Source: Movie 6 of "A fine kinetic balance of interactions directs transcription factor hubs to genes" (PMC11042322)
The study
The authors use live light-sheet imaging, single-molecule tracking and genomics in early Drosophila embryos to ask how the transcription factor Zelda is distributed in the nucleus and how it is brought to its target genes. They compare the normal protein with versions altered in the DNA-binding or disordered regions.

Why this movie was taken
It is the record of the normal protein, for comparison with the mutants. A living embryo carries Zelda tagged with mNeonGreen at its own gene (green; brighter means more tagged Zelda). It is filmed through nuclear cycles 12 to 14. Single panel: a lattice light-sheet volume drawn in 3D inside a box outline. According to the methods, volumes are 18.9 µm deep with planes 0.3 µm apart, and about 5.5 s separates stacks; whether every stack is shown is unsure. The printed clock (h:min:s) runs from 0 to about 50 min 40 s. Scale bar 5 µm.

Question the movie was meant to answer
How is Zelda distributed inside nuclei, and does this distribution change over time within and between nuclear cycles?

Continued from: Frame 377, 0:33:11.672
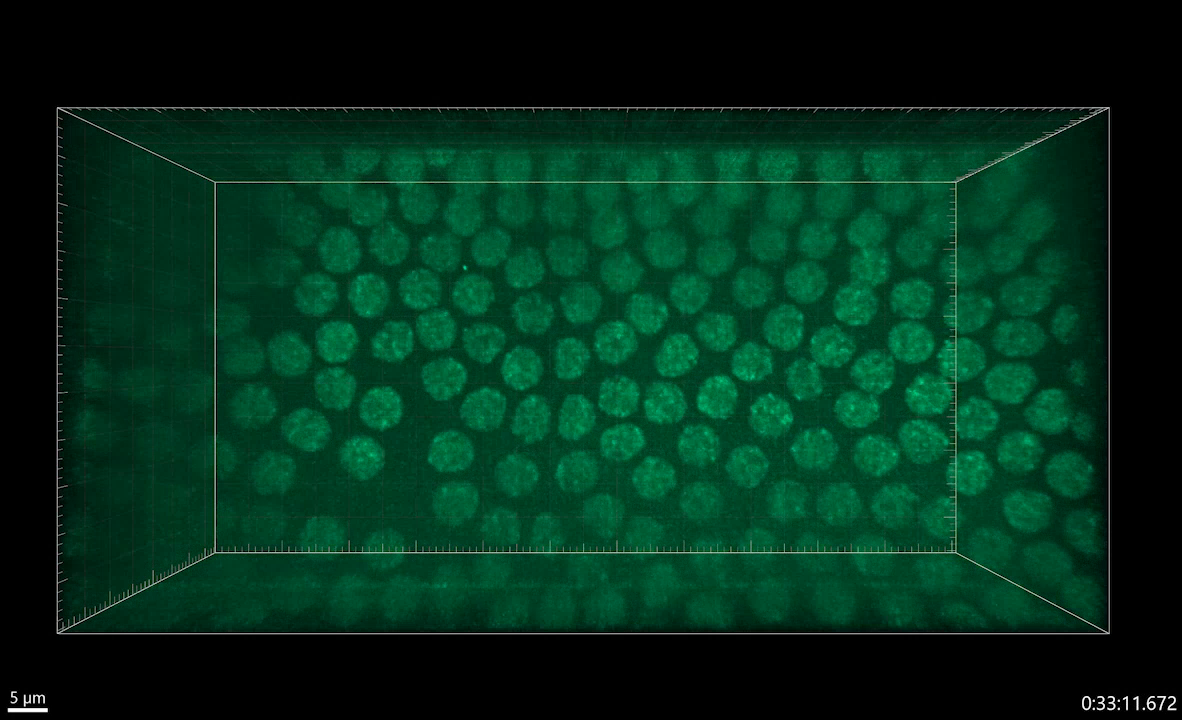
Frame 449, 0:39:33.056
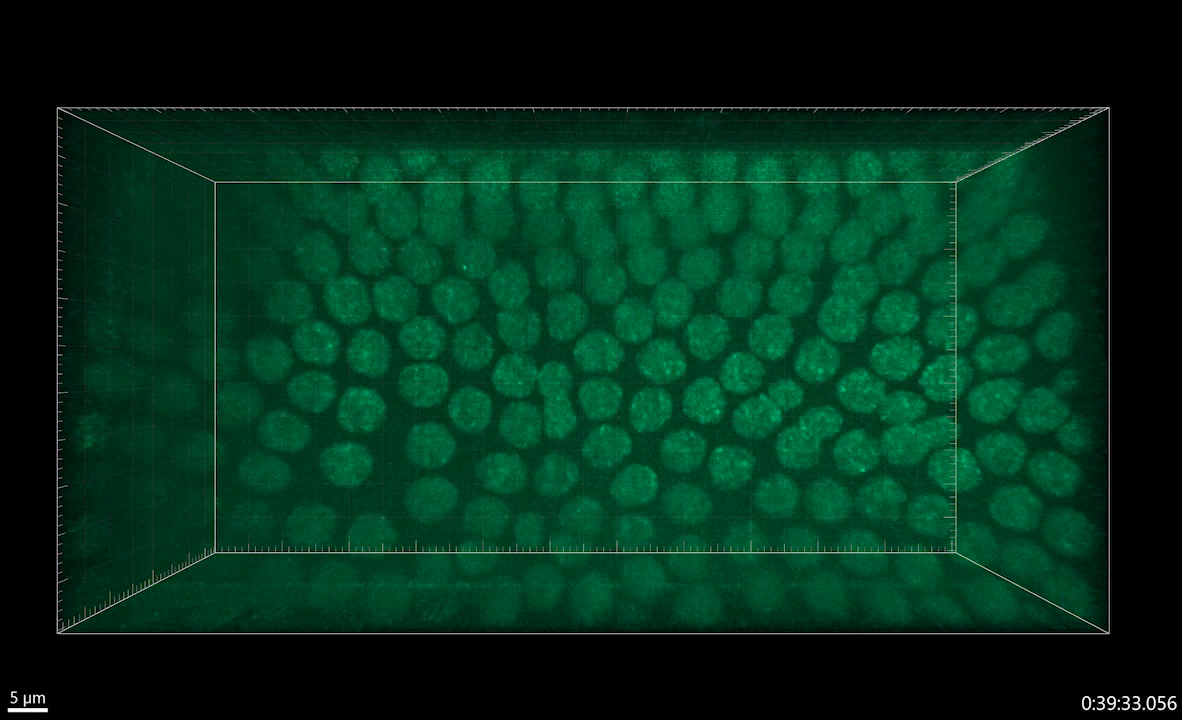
The cycle 14 nuclei settle into a long interphase and hold their Zelda, while some are pushed into contact. Over more than six minutes they widen only slightly and dim gradually, without a clear cytoplasmic gain. Import therefore roughly balances loss, and bleaching could explain much of the decline. Coarser patches soften early, leaving finer, lower-contrast foci over a smoother nucleoplasm, with a few bright spots that come and go. Zelda is probably dispersing over more open chromatin, though a smaller detectable bound fraction would look similar.

Several neighbours now touch or overlap. The clearest pair, one of them narrow, draws together over about three minutes and then stays joined as a dumbbell with a waist. Because they began as separate round bodies, collision fits better than failed sister separation. Crowding by swelling nuclei or weak cytoskeletal spacing could cause this; fusion is not shown, and overlap in depth may explain other pairs. The sparse patch remains open nearby, so crowding is uneven.

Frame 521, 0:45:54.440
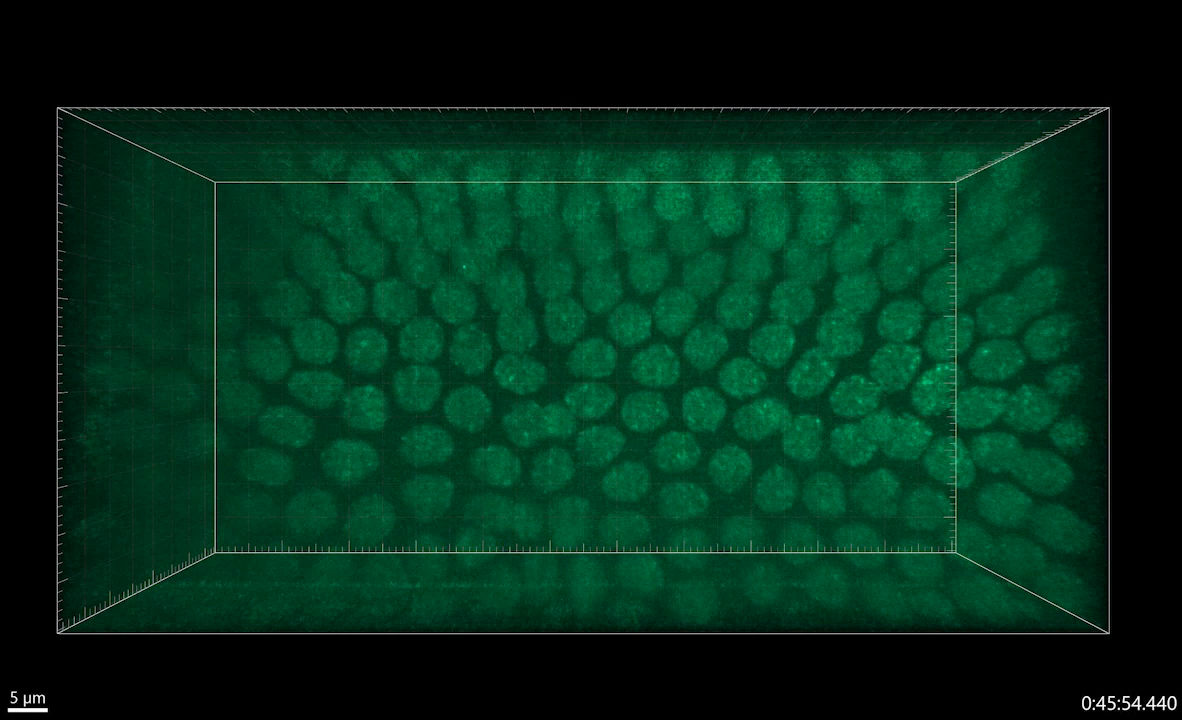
The cycle 14 nuclei remain in interphase with most of their Zelda, but the crowded layer now loses a nucleus from view. The dumbbell breaks at its waist near 41:45. Its narrow half then shrinks over about two minutes to a small, irregular, still bright scrap and vanishes by about 44:00, leaving a gap. It never empties into the cytoplasm or merges with a neighbour, so sinking out of the imaged depth or collapse fits best. In other work, abnormal nuclei are eliminated into the yolk in this way (PMC3566930), though descent is not resolved here. Its former partner slides onto another neighbour and stays overlapped, so their earlier junction was contact, not fusion.

Other contacts also resolve. One joined outline shortens and ends as a round nucleus no larger than its neighbours, as if one partner had moved deeper. Elsewhere a small partner blurs behind a larger one, leaving a single oval. A cluster of overlapping nuclei persists nearby, so spacing is still uneven.

The other nuclei dim modestly over a dark cytoplasm, so bleaching remains sufficient and nothing resembles mitotic release. Small foci still come and go at about the same number. More nuclei are oval or uneven, perhaps through crowding or cytoskeletal forces.

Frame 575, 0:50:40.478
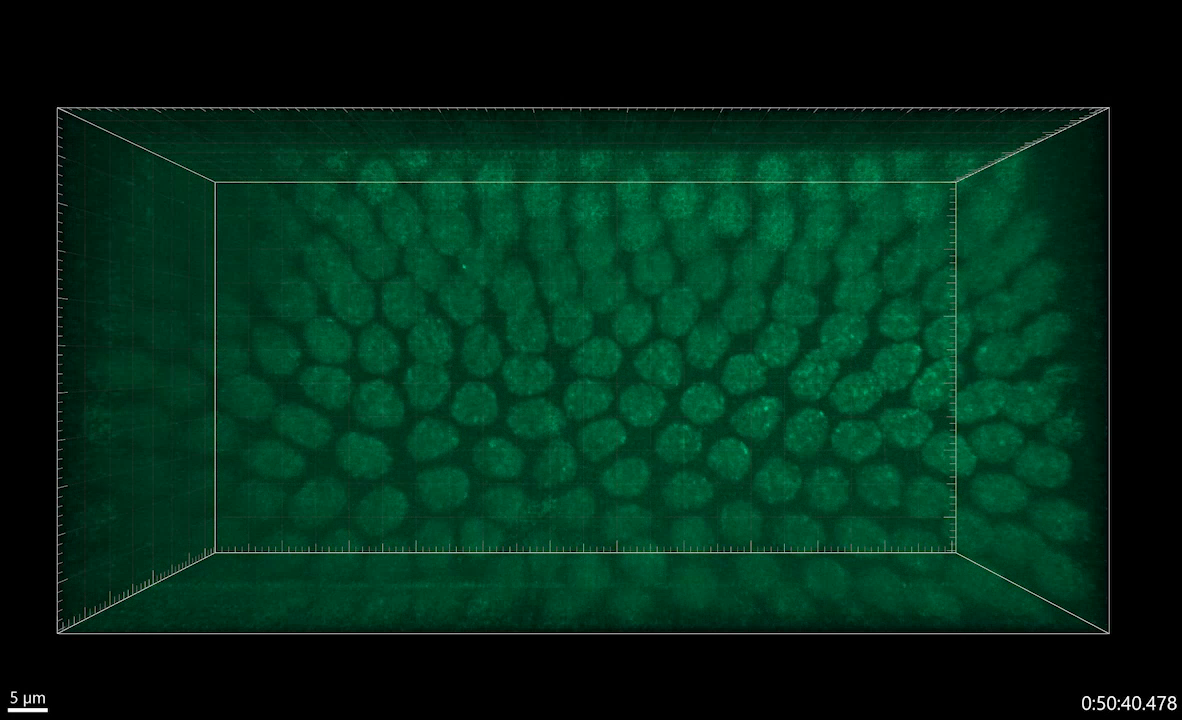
The nuclei stay in a prolonged interphase, holding their Zelda as the recording ends. About 22 minutes have passed since they refilled, against roughly 16 to 17 in the previous cycle, with no rapid emptying, which strengthens the cycle 14 assignment. In other work, this pause follows loss of Cdc25 activity and accompanies major zygotic transcription and cellularization; neither is visible here.

Nuclear Zelda dims slightly without clear cytoplasmic gain, so retention plus bleaching remains sufficient. Inside, small foci brighten and fade over a smoother nucleoplasm, some near the nuclear edge. Zelda clustering thus persists well into this interphase, with about as many foci as before, though turnover and movement through focus cannot be separated.

The surviving half of the former dumbbell becomes increasingly superimposed on its neighbour, and its visible part shrinks to a bright patch at that nucleus's edge. It may be following its partner out of the layer, but overlap in depth hides its fate. In the crowded cluster, one overlapping pair separates into two nuclei over about four minutes, so contact there was reversible, not fusion. Meanwhile two neighbours press together and remain touching. Cytoskeletal forces are probably still adjusting spacing, though depth overlap could exaggerate contacts.

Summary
Nuclei in this syncytial embryo share one cytoplasmic Zelda pool, which they import in interphase and release at mitosis. At 0:00, presumed cycle 12 nuclei are Zelda-rich and patchy. They dim over the next two minutes, and by 3:00 most Zelda has escaped, probably through permeabilising envelopes. It is then nearly uniform until about 6:21, with no detectable retention on chromosomes.

By 7:03, smaller and more numerous nuclei are refilling as the cytoplasm darkens, so the existing pool probably supplies them. They keep swelling and importing beyond 10:25, while foci multiply and gain contrast until about 9:10–9:40, probably as chromatin decondenses. Cycle 13 nuclei then hold Zelda, with slow dimming and slightly falling contrast, until they empty again around 23:30–24:30, in sequence across the field.

Nuclei refill by 28:46, first on the side that emptied first. Foci again multiply, then lose contrast by about 39:30. Nuclei keep Zelda until 50:40 without another division, supporting cycle 14, while a few crowded nuclei touch, separate or disappear from the layer.

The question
The movie answers this partly. It shows clearly that Zelda is unevenly distributed, in many small foci with poorer gaps between them (1:35, 10:25), and that the pattern changes. Within cycles 13 and 14 it goes from a few clumps per nucleus on re-entry (7:03, 28:57) to more numerous foci as nuclei swell. Foci density changes little in cycle 13 and falls modestly early in cycle 14; contrast peaks within about three minutes of refilling, then declines, more strongly in cycle 14, before Zelda is lost at mitosis (24:32) or persists as foci to the end (50:40). Bleaching, depth and display scaling, including a display ceiling at the start, prevent comparing Zelda levels or focus numbers between cycles. Individual foci cannot be tracked, and neither DNA binding nor target genes are shown.

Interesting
1. Two small cycle 13 nuclei join (8:28–9:42), then shorten into a compact, brighter body without widening (11:39). It keeps Zelda, even brightening, while neighbours empty (24:32), then nearly vanishes by about 26:36. They could be failed sisters, or collided nuclei, with compaction, delayed envelope opening and subsequent loss from the cortex. Joining is fairly certain; cause and fate are not. Histone and lamin markers with deeper stacks would test this.

2. The smooth companion body and several deeper bodies keep Zelda through the first mitosis. They may be yolk or dropped nuclei whose envelopes stay closed; confidence is low to moderate, since aggregates remain possible. Rounded bodies also stay bright through early mitoses in the paper's ZF1–6/+ movie, so they are not peculiar to this embryo. DNA and nuclear-pore labels would identify them.

3. In cycle 14, two nuclei touch as a dumbbell, part near 41:45, and one shrinks and vanishes by about 44:00 while still bright; the other becomes hidden over a neighbour by 50:40. Another touching pair separates. Contact is probably reversible, and the vanished nucleus probably left the cortex; I am moderately sure, because depth overlap and the limited imaged depth can mimic both. Deeper stacks with lamin, microtubules and actin labelled would test this, with lower-light controls for photodamage.

